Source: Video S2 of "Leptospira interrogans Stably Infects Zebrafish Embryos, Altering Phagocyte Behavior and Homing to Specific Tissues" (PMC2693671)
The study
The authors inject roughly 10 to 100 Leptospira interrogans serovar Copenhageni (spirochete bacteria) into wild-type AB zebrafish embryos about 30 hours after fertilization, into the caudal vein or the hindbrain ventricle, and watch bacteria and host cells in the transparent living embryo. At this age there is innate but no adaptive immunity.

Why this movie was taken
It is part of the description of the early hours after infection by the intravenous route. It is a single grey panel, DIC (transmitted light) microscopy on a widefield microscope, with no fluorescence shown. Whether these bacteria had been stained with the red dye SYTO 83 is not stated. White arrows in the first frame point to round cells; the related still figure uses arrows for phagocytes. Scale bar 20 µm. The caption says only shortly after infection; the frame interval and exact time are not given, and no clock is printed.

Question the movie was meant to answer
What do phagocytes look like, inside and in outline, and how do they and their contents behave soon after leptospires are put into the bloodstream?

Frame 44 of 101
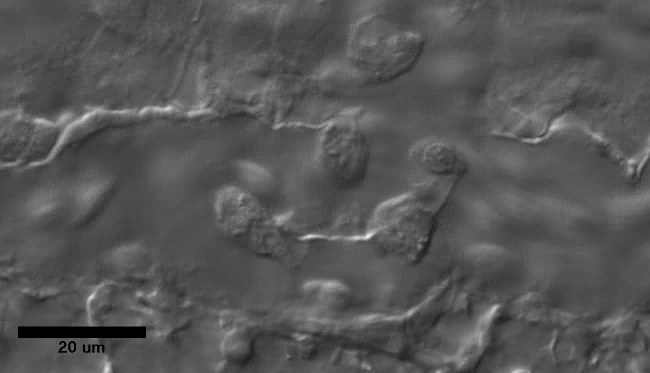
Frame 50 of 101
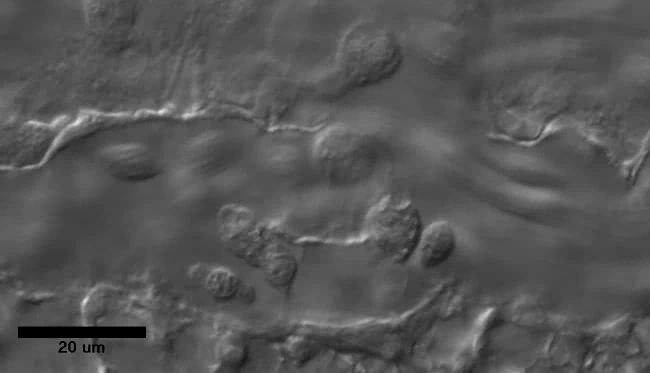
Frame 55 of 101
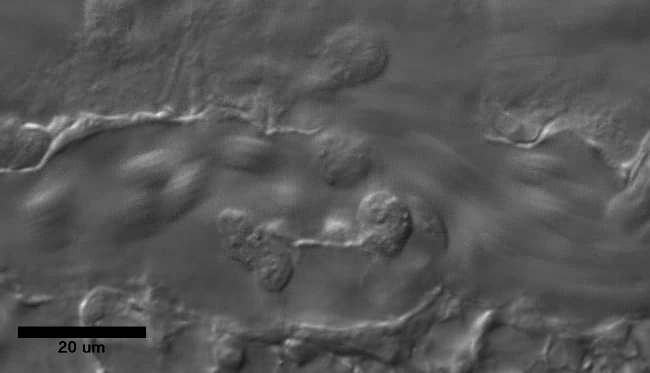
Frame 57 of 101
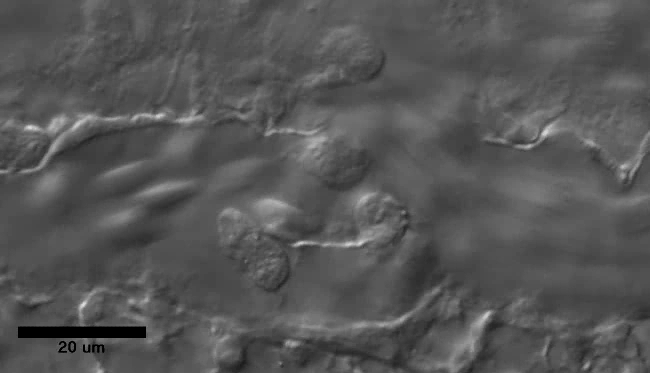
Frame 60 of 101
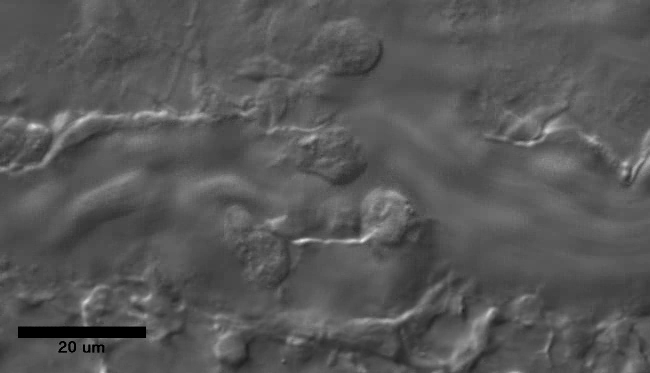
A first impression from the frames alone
Sheet-first passage around an obstacle, with a constricted waist as contents cross. Seen: a granule-poor triangular sheet appears past the partition's near end (38-43), granular cytoplasm enters it (44-46), the body becomes two lobes joined by a narrow waist (49-55), the leading lobe fills while the rear cap shrinks (55-61), and by 70 the whole cell is on the other side. The partition stays put. Established: a thin lamella followed by flow of the cell body is a known mode of leukocyte crawling. Inference: the cell moves between blood channels against drag by moving its contents in stages, perhaps with the nucleus passing the waist around 49-52. It looks more like patrolling than waiting for prey.

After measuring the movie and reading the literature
Phagocyte crawls past a vessel partition, sheet first
One white blood cell of four watched in an infected fish embryo's blood vessel moves to the other side of a thin partition by sending out a flat sheet, then flowing into it with a mild waist halfway; this is an ordinary way for such cells to crawl.

What cannot be tested comes first: the movie has one focal plane, no label for cell, nucleus or endothelium, no clock, and no uninfected partner. The finding is one event, in one of four arrowed phagocytes, and none of four other movies shows another.

Within those limits the event is there. With frames aligned to the bright partition, the cell goes from above it to below it between frames 38 and 70. The sheet really does come first: its edge rises above a matched strip of lumen from frame 37, and not in 28-36, while textured cytoplasm on the far side is still only 5-12 µm2 in 41-43. Cytoplasm then fills the sheet (44-47). The cell becomes two lobes with a middle about 4.7 µm wide, against about 8.4 for the front lobe and about 5.7 for the rear cap (50-52), so the waist is mild. Far-side area reaches a mean of 56 µm2 (55-61) while the near side falls from 61 to 35.

The chief rival is two cells swapping focus. It is weak because rear, waist and front are sharp together in 50-58. It is not excluded: the rear cap's last shrinkage coincides with loss of focus, the cell blurs in 62-68, total area is not conserved, and the one granule followed stops at the waist.

Lamella first, body after, is ordinary leukocyte crawling, and that part of the interpretation fits. Two channels are plausible, as red cells pass on both sides. Work against drag and staged nuclear passage are untested. Patrolling is not supported: after roughly one cell diameter the cell stays by the partition from 70 to 101 and extends a sheet back leftward. A faint line across the crossing point is deeper than control strips, so passage through a hole in a septum remains open, though the cell's own membrane or shadow could give it. A fibre to the lower wall in 45-50 could be tether or endothelial strand.

The right-hand phagocyte extends and withdraws a similar sheet without its body following.

The source paper uses this movie for vesicles. Fig. 1E shows three of these phagocytes after the crossing; the text read and both figures do not mention the passage. The nearest paper opened is PMC12307229, on front and body coordination past pillars; others cover deformation past vascular obstacles, zebrafish macrophage shapes and plexus pillars. What is left is a single unlabelled example in a living vessel.

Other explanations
1. Two cells that swap focus: 6%. For: two round ring-like lobes in 50-54; the rear fades while focus changes after 60. Against: rear, waist and front are sharp together in 50-58; the front lobe grows within a sheet that preceded it; nothing remains above by 70.

2. Passage through a hole in, or under, a thin septum, rather than round a free end: 30%, a variant of the main explanation and not exclusive of it. For: a faint dark line continues left of the bright edge at y 223-225 px before and after the crossing. Its depth, -3.9, -6.1, -8.7 and -8.6 in four windows, exceeds the deepest of four control strips each time (-2.3, -3.1, -2.7, -2.3). Against: the strip lies beside or under the cell, so a DIC shadow or the cell's own anchored membrane can give it; a later lamella leaves from it.

3. The sheet is an endothelial fold or bridge uncovered by focus: 8%. For: transient endothelial bridges occur in this plexus (PMC10706262). Against: the edge is absent in 28-36, appears at 37 and is then filled by granular cytoplasm. The 45-50 fibre alone could be such a strand: undecided.

4. Passive displacement by flow or drift: 3%. Against: partition-registered, lamella at the front, staged inflow.

5. Division, apoptosis or blebbing: 2%. Against: the lobes re-merge.

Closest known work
NEAREST: PMC12307229 (passages read): dendritic cells in pillar mazes and confinement; obstacles split the lamellipodium and front and cell body are coordinated. Same: sheet first, body follows past an obstacle. Differs: in vitro, labelled, mouse cells, real confinement. Left as new: one unlabelled instance by a phagocyte inside a living zebrafish vessel.

PMC8167051 (passages read): neutrophils under endothelium deform past obstacles, through gaps averaging 6 µm, minimum 2 µm. Differs: human cells, basolateral, in vitro.

PMC6250837 (review, passages read): intraluminal crawling with lamellipodium; hourglass nucleus in constrictions. Differs: general mode; our nucleus is unseen.

PMC8115330 (passages read): zebrafish embryonic macrophages change shape as they migrate. Differs: on the outer side of the vein and between the vessels, uninfected, not round a luminal partition.

PMC10706262 (passages read) and PMC6026200 (abstract and opening passages only): pillars, meshes and bridges in this venous plexus; they explain a partition, and no leukocyte crossing appeared in the passages read.

Search openings only: PMC8485030, PMC5742122 (patrolling monocytes); PMC10150694 (competing fronts at bifurcations).

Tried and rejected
Drift as the cause: rejected. Sheet edge as noise: rejected against a matched lumen strip and earlier frames. Two-cell swap: unlikely, not excluded. Area conservation as a one-cell test: failed as a test, because total varies 43-128 µm2 with focus, halos, sheet and fibre. Granule transit through the waist: not shown; it stops at the waist. Faint line as noise: not rejected as a structure; it exceeds control strips, but its source is unknown. Nuclear passage, speed, flow resistance: not measurable.

